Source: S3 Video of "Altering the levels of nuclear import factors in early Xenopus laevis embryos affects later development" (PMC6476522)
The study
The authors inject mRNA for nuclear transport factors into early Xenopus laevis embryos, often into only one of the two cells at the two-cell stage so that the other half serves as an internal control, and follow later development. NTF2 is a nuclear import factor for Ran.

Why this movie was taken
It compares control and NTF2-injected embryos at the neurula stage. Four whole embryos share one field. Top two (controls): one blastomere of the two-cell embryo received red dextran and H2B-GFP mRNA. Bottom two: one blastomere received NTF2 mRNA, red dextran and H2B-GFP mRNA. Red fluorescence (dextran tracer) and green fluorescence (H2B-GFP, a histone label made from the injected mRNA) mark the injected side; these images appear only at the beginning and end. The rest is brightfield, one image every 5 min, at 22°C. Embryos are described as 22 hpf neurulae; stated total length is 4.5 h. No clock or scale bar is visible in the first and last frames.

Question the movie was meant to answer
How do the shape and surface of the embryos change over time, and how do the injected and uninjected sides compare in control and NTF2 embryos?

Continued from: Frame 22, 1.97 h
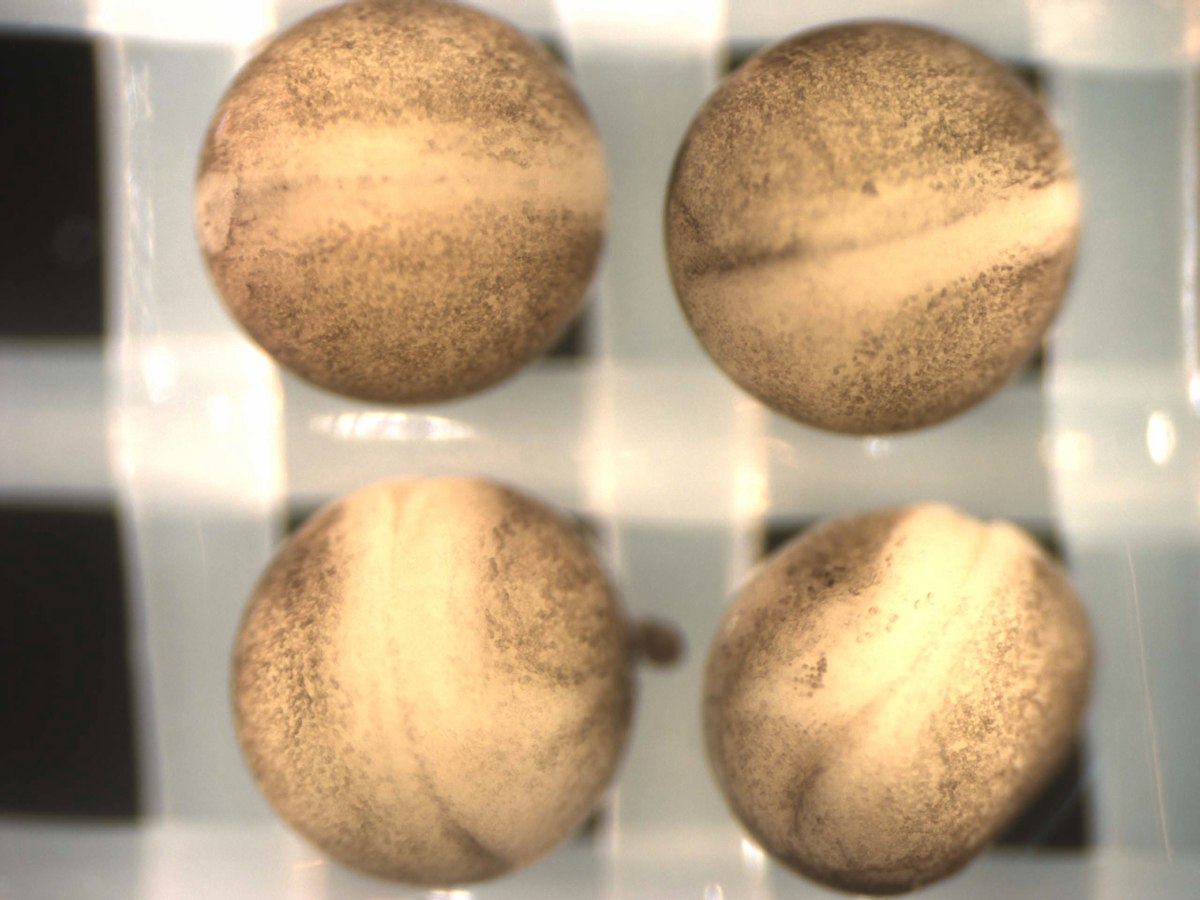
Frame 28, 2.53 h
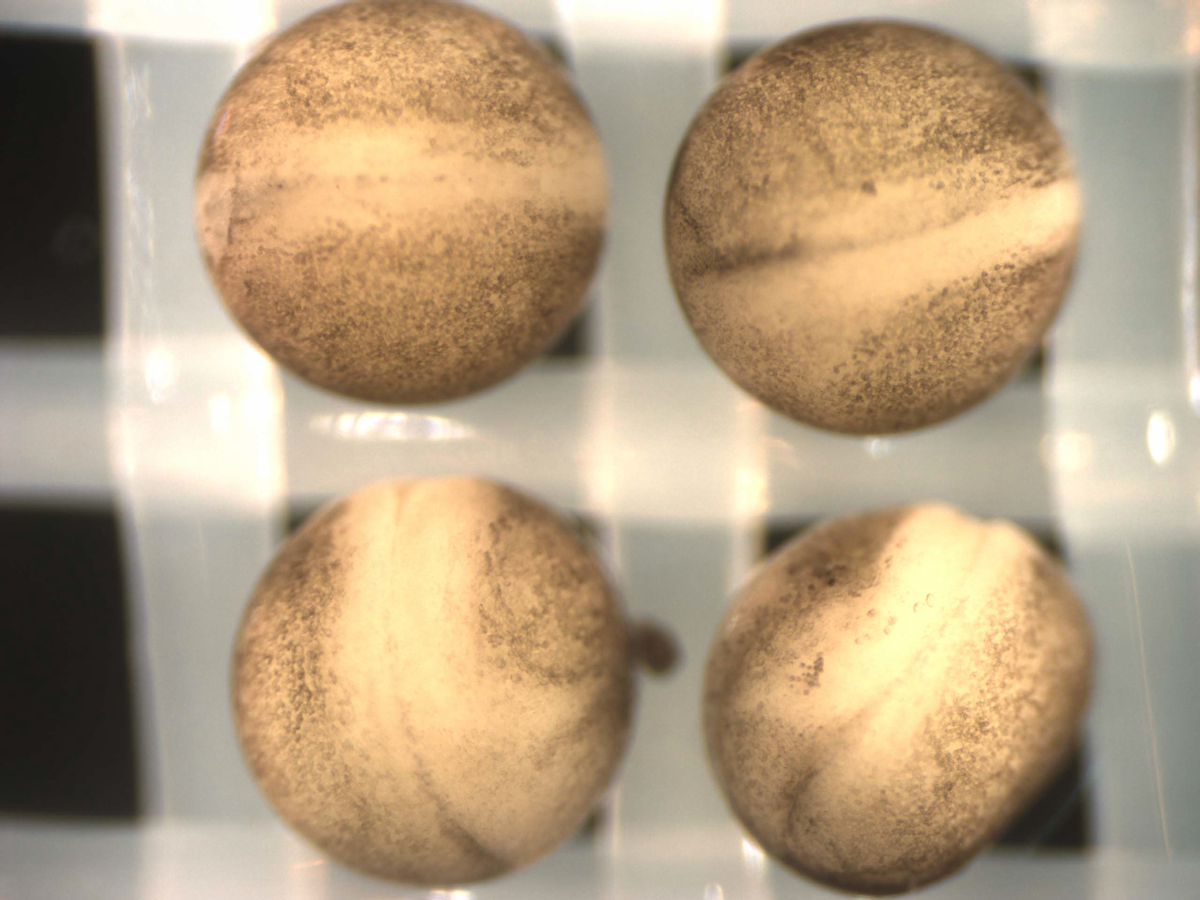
The pigmented ectoderm on the injected side of one NTF2 embryo advances toward the midline as a coherent sheet. Its neural border, a chain of dark cells or clumps, moves inward as that half of the dorsal surface narrows by about 4% in 34 minutes, twice as much as the uninjected half. The cells keep their neighbours and no gap opens, so this is convergence, with the epidermis closing over narrowing neural tissue, and not local loosening of contacts. Pigment gathering or apical narrowing may make the border cells look darker.

The same embryo's groove has nearly gone from the middle of the axis, with a short crease left at one end and the dark seam at the other, consistent with continued fold joining. In the other NTF2 embryo, the pigmented cluster travels with the sheet without dispersing.

The flank body has almost stopped creeping and has not grown, so I see no sign of continuing shedding.

In one control, the smooth unpigmented patch at the end of the axis is stretching into a longer, straighter-edged strip as the tissue beside it extends toward it. After 2.5 h all outlines remain round, but the dorsal surfaces beneath those outlines are lengthening in controls and NTF2 embryos alike.

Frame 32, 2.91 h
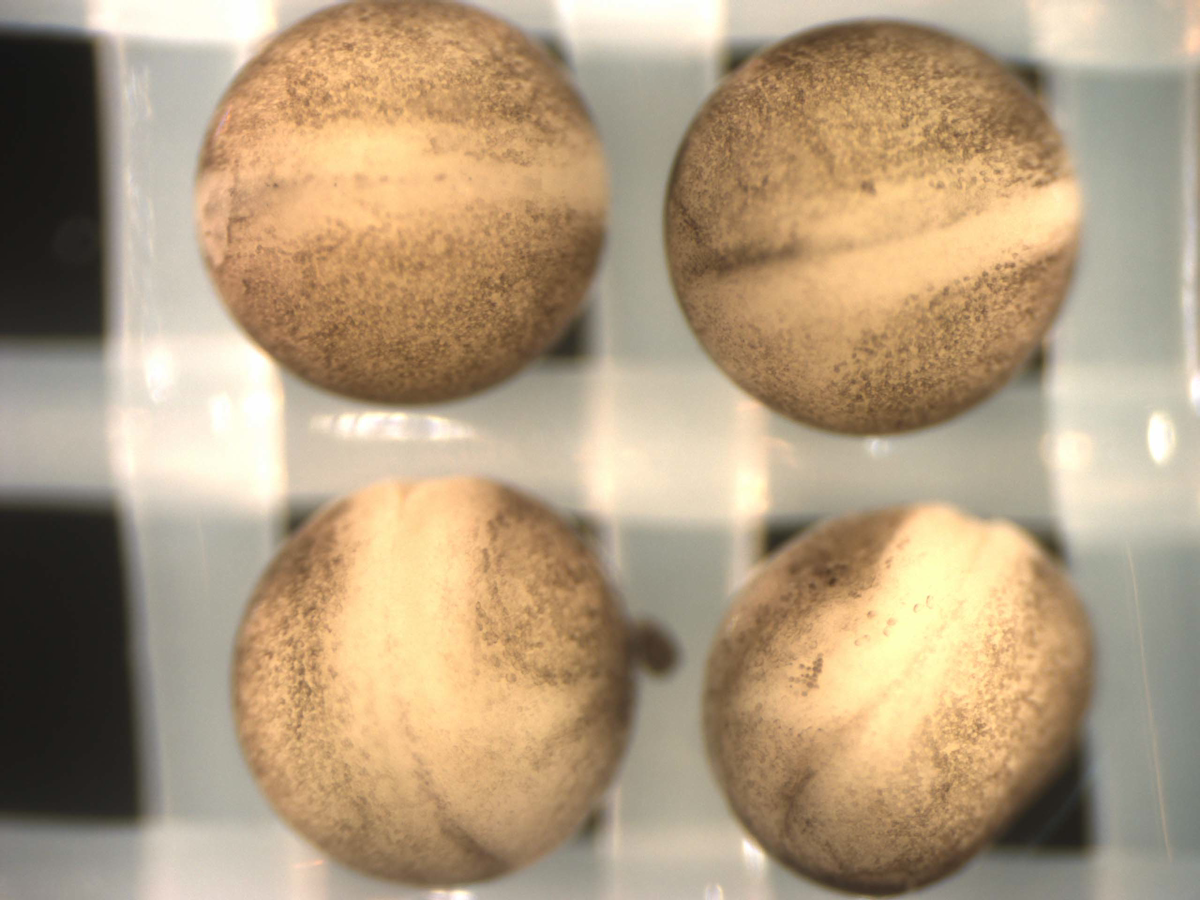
Convergent extension continues, while the mid-axis groove of one NTF2 embryo has reached its faintest state and changes little more. Only broken pigmented traces remain there, and the crease at one end shortens toward that end; the dark seam toward the other persists. Most of the visible sealing or flattening had therefore already happened. Closure of the tube beneath cannot be seen.

The superficial ectoderm on this embryo's uninjected flank has a beaded, cobblestone look that has been present since brightfield began, with individual pigmented cells standing out beside the pale band. Rounded, dark cells are therefore not specific to the NTF2 side and may reflect normal apical doming or pigment gathering.

The pale territory keeps narrowing. In these 23 minutes the injected half contracts across the axis by about 3% and the uninjected half by about 1%. The controls narrow by only about 0.5% and lengthen by about 1%, so the NTF2-injected side is if anything moving faster, although a wider starting band leaves it farther to travel.

In the other NTF2 embryo, the pigmented cluster and rounded cells move with the sheet without a breach or dispersal. The flank body stays attached without growing.

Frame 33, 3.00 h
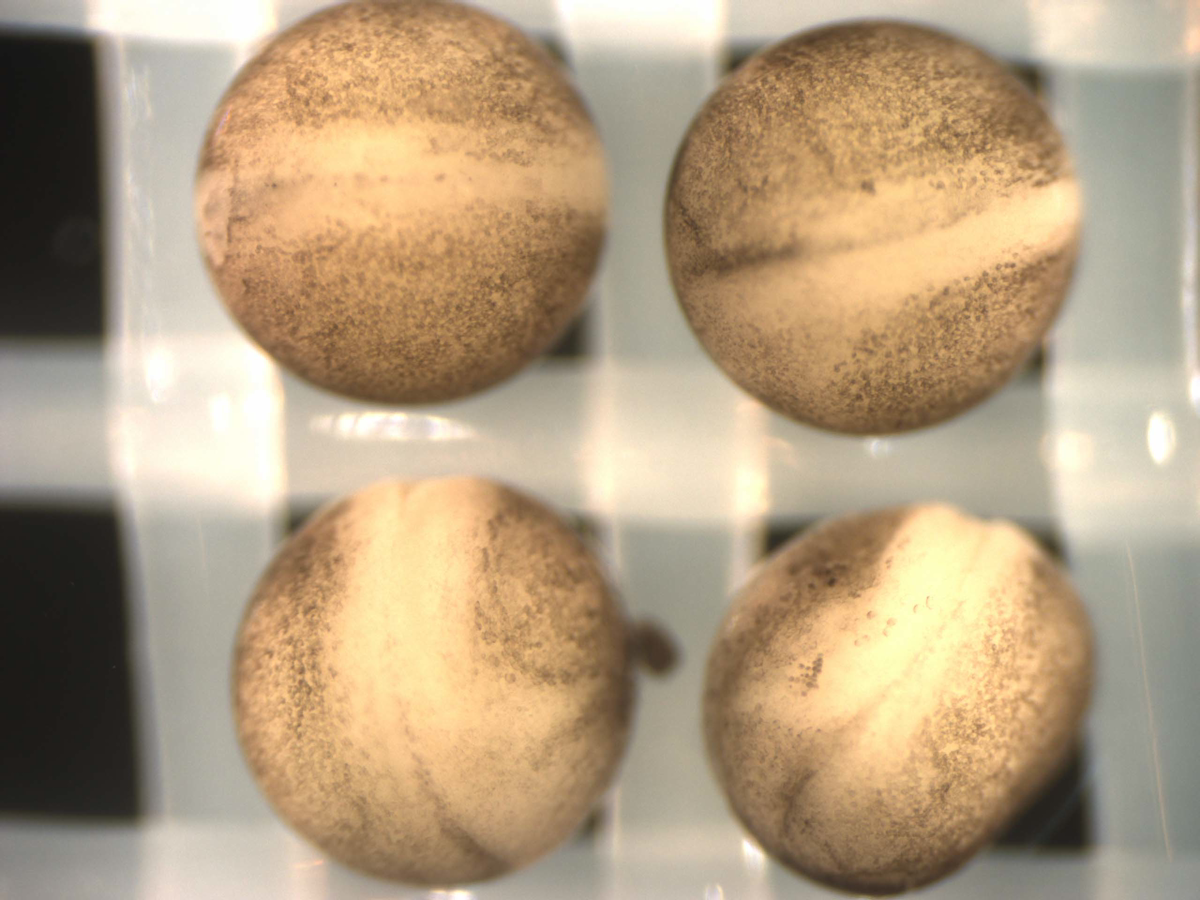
These five minutes show one small increment of the same movement. The dorsal surface stretches by about 0.2-0.3% along the axis in every embryo and narrows by 0.1-0.6%, too little to see by eye but matching the pace of the longer intervals. Convergent extension therefore looks continuous, built from many small cell rearrangements with no sudden step.

On the uninjected flank of one NTF2 embryo, the beaded, cobblestone ectoderm persists with the same dark cells beside the same neighbours. This makes a momentary contraction an unlikely cause of the texture. Slightly domed apical surfaces with pigment gathered beneath them probably produce it, although brightfield cannot separate the two.

The same embryo's mid-axis groove is as faint as before. Both of its sides narrow slightly, so there is no sign of the uninjected half outpacing the injected one. In the other NTF2 embryo, the pigmented cluster and the rounded cells near the midline keep their arrangement, with no gap opening.

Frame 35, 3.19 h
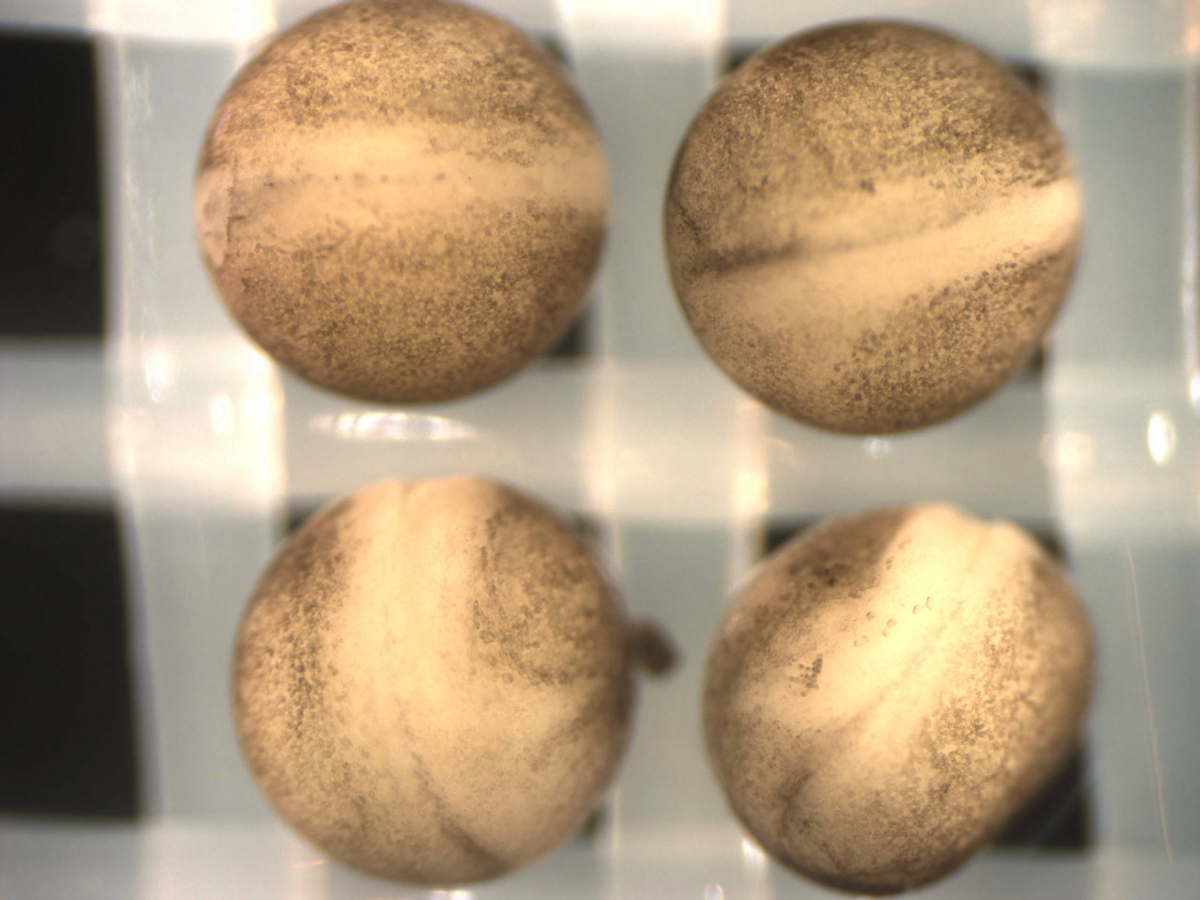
Dorsal convergence goes on slowly over these 11 minutes while the surface keeps its cell-by-cell order. The tissue lengthens by about 0.3-0.6% along each axis. In the NTF2 embryo with the cobblestone flank it narrows by about 1.5% on the injected side and 0.6% on the uninjected side. The cobblestone cells keep their places relative to one another, but the flank they belong to is not stationary: it has been sliding along the axis toward the creased end since filming began. Its faint mid-axis groove stays the same, so this interval adds no new evidence for fold sealing.

On the injected side of the other NTF2 embryo, the scattered spots near the midline are ring- or crescent-like, as they have been from the start, and the pigmented cluster stays nearby. They may be rounded cells bulging from the epithelium, but none leaves and no gap opens beneath them, so a progressive loss of attachment is not supported. The controls move in the same converging pattern, more weakly, so surface motion alone does not reveal a defect on the NTF2 side.

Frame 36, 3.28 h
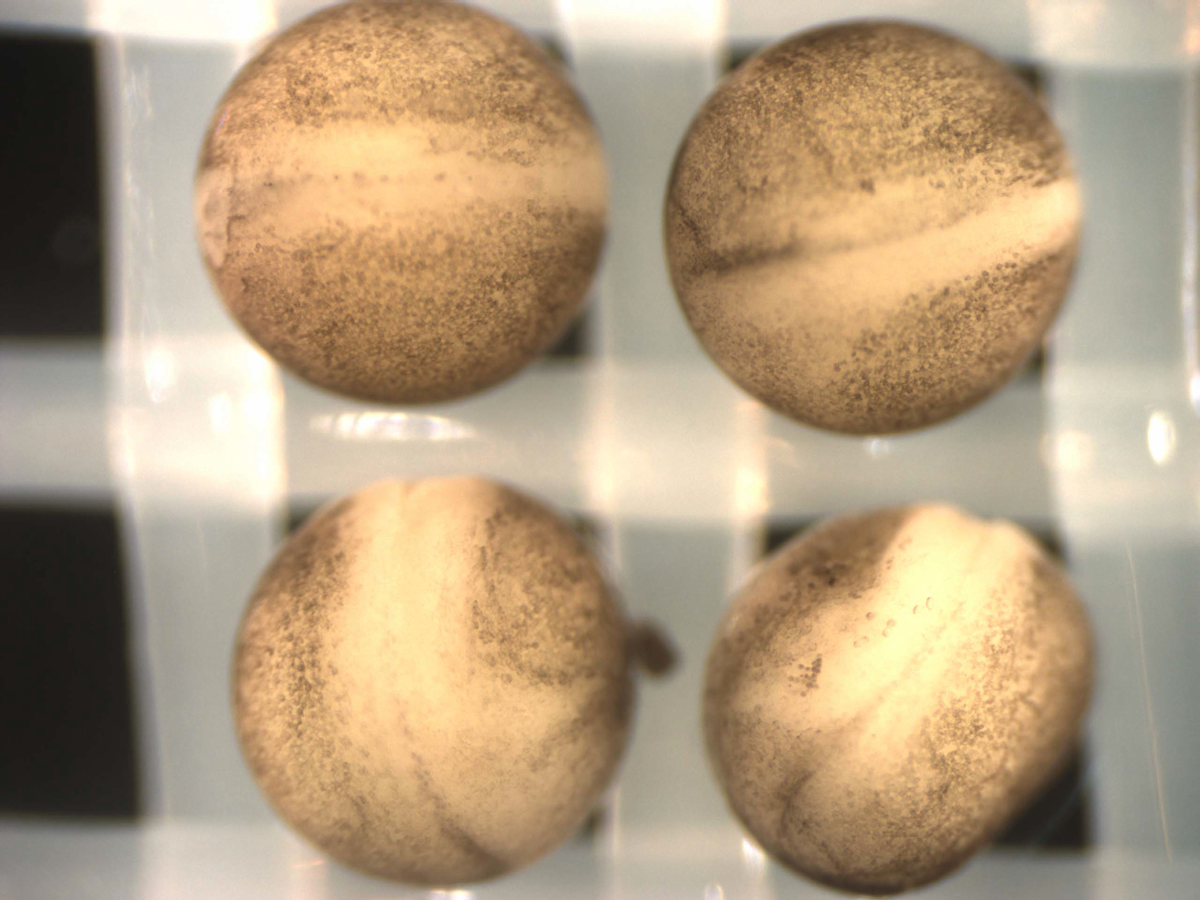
The embryos again show only a small step of convergence in five minutes, at most about 0.6% across the axis, with a matching slight lengthening. On the uninjected flank of one NTF2 embryo, the same dark, domed-looking cells lie beside the same neighbours. The uninjected half is not outpacing the injected one: over the past three hours the injected-side pigment has come farther toward the midline, by about 7% of the embryo's diameter. Part of that is a sideways shift of the midline itself.

In the other NTF2 embryo, the ring-like spots on the injected side persist near the midline, with the pigmented cluster beside them. They drift with the sheet and keep their spacing. Cells that were losing attachment might be expected to stray from their neighbours or leave a gap, but none does. They are probably rounded cells still held in or on the sheet. The controls remain intact and are converging at a similar or slower rate.

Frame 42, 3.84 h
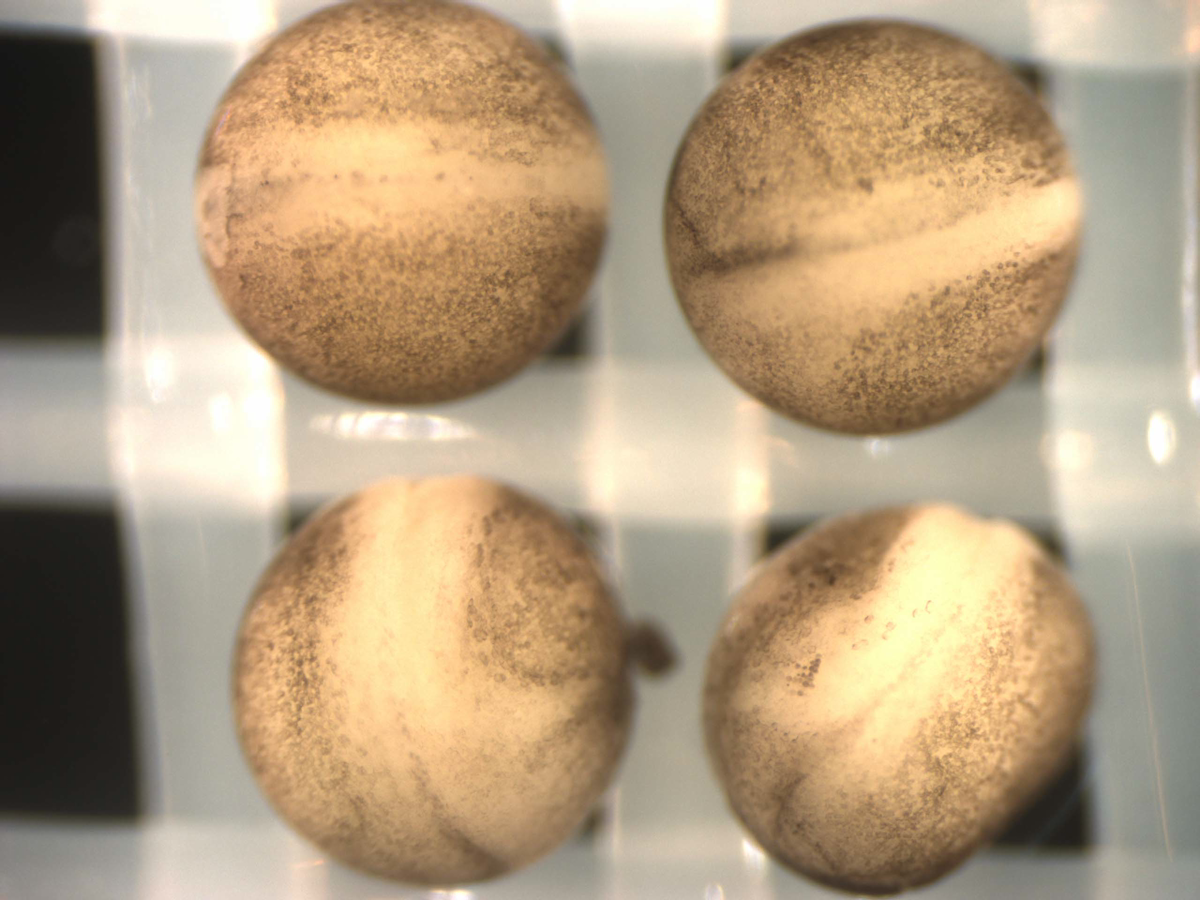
The epidermis is spreading dorsally as the neural tissue narrows, and over these 34 minutes the movement is clear in all four embryos. The dorsal surface lengthens by about 1-1.5% along the axis and narrows by about 1-3.5%, while the outlines stay round. In the NTF2 embryo with the faded groove, pigmented ectoderm on the injected side moves plainly toward the midline: that half narrows by about 4%, against 1% on the uninjected side, which is the opposite of a lag. The crease left at one end of its axis has almost disappeared over the edge of the body, consistent with further fold joining or with that tissue being carried out of view.

In the other NTF2 embryo, the ring-like spots near the midline and the pigmented cluster move with the sheet on the injected side, with no cell leaving and no gap opening. The cluster has become a narrower array aligned more nearly with the axis, as expected if the tissue carrying it is converging and extending, though a slight rotation of the embryo contributes. This says the cells stay attached during deformation, but does not measure the strength of their junctions. The flank body on the first embryo neither grows nor detaches.

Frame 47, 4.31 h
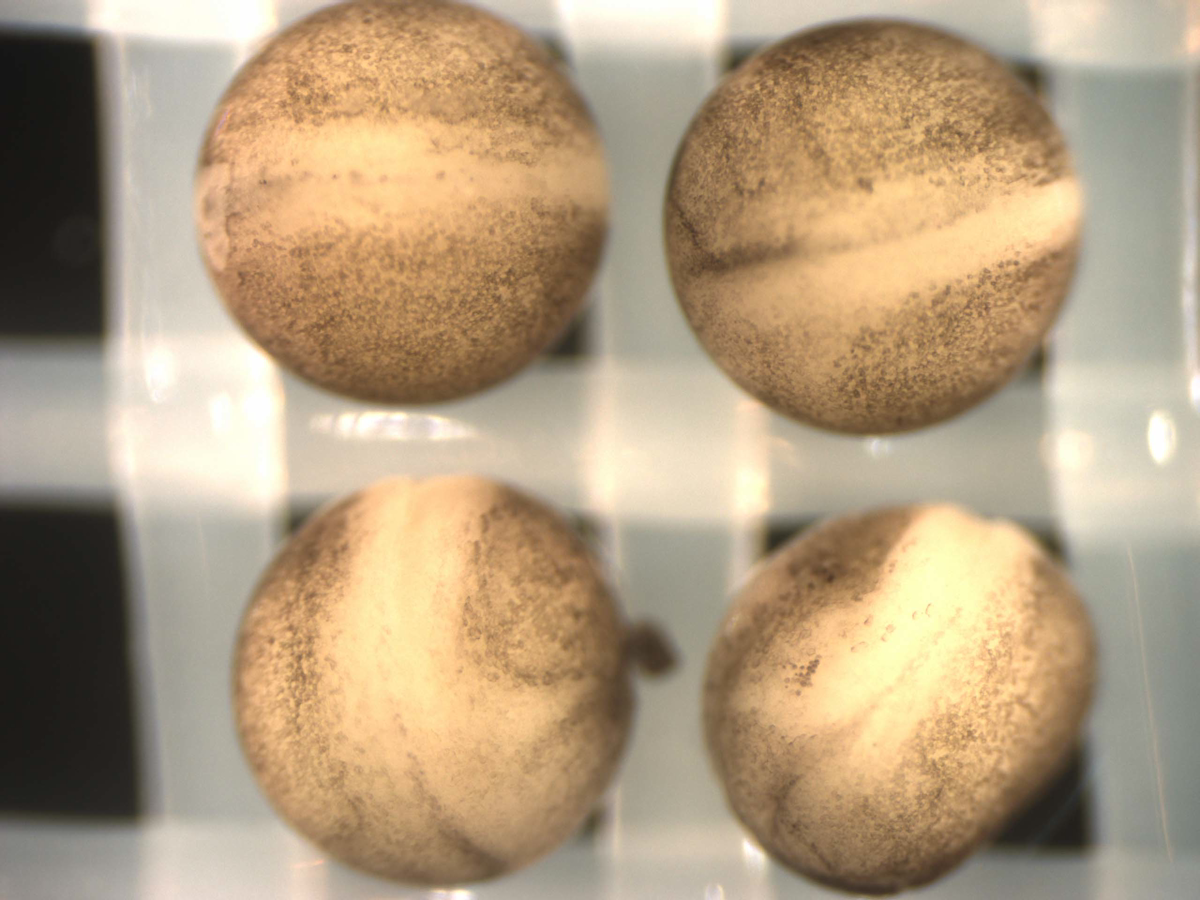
Dorsal convergence and lengthening continue to the end of brightfield, and the slow drift has built into a clear trend. Since 0.19 h, the central dorsal surface has lengthened by about 9-17% along the axis and narrowed by about 5-8% in the controls and 12-25% in the NTF2 embryos. The outlines have stayed round, probably because an intact vitelline envelope keeps the lengthening axis curved around the sphere. A round outline is therefore not evidence of arrested development.

In the NTF2 embryo with the faded groove, pigmented ectoderm on the injected side has travelled about 10% of the embryo's diameter toward the starting midline, with about 4% of that due to a shift of the whole midline. Its injected half has narrowed more than its uninjected half. In the other NTF2 embryo, rolling makes the side-to-side comparison weak, but the injected half has not narrowed less either. These data give no support for slower convergence on the NTF2 side; the asymmetry present from the start must have arisen earlier or from pigment.

The pigmented cluster and rounded spots remain within the sheet, so there is no sign of shedding or tearing. The smooth patch on one control has lengthened from about a sixth to a quarter of the embryo's diameter.

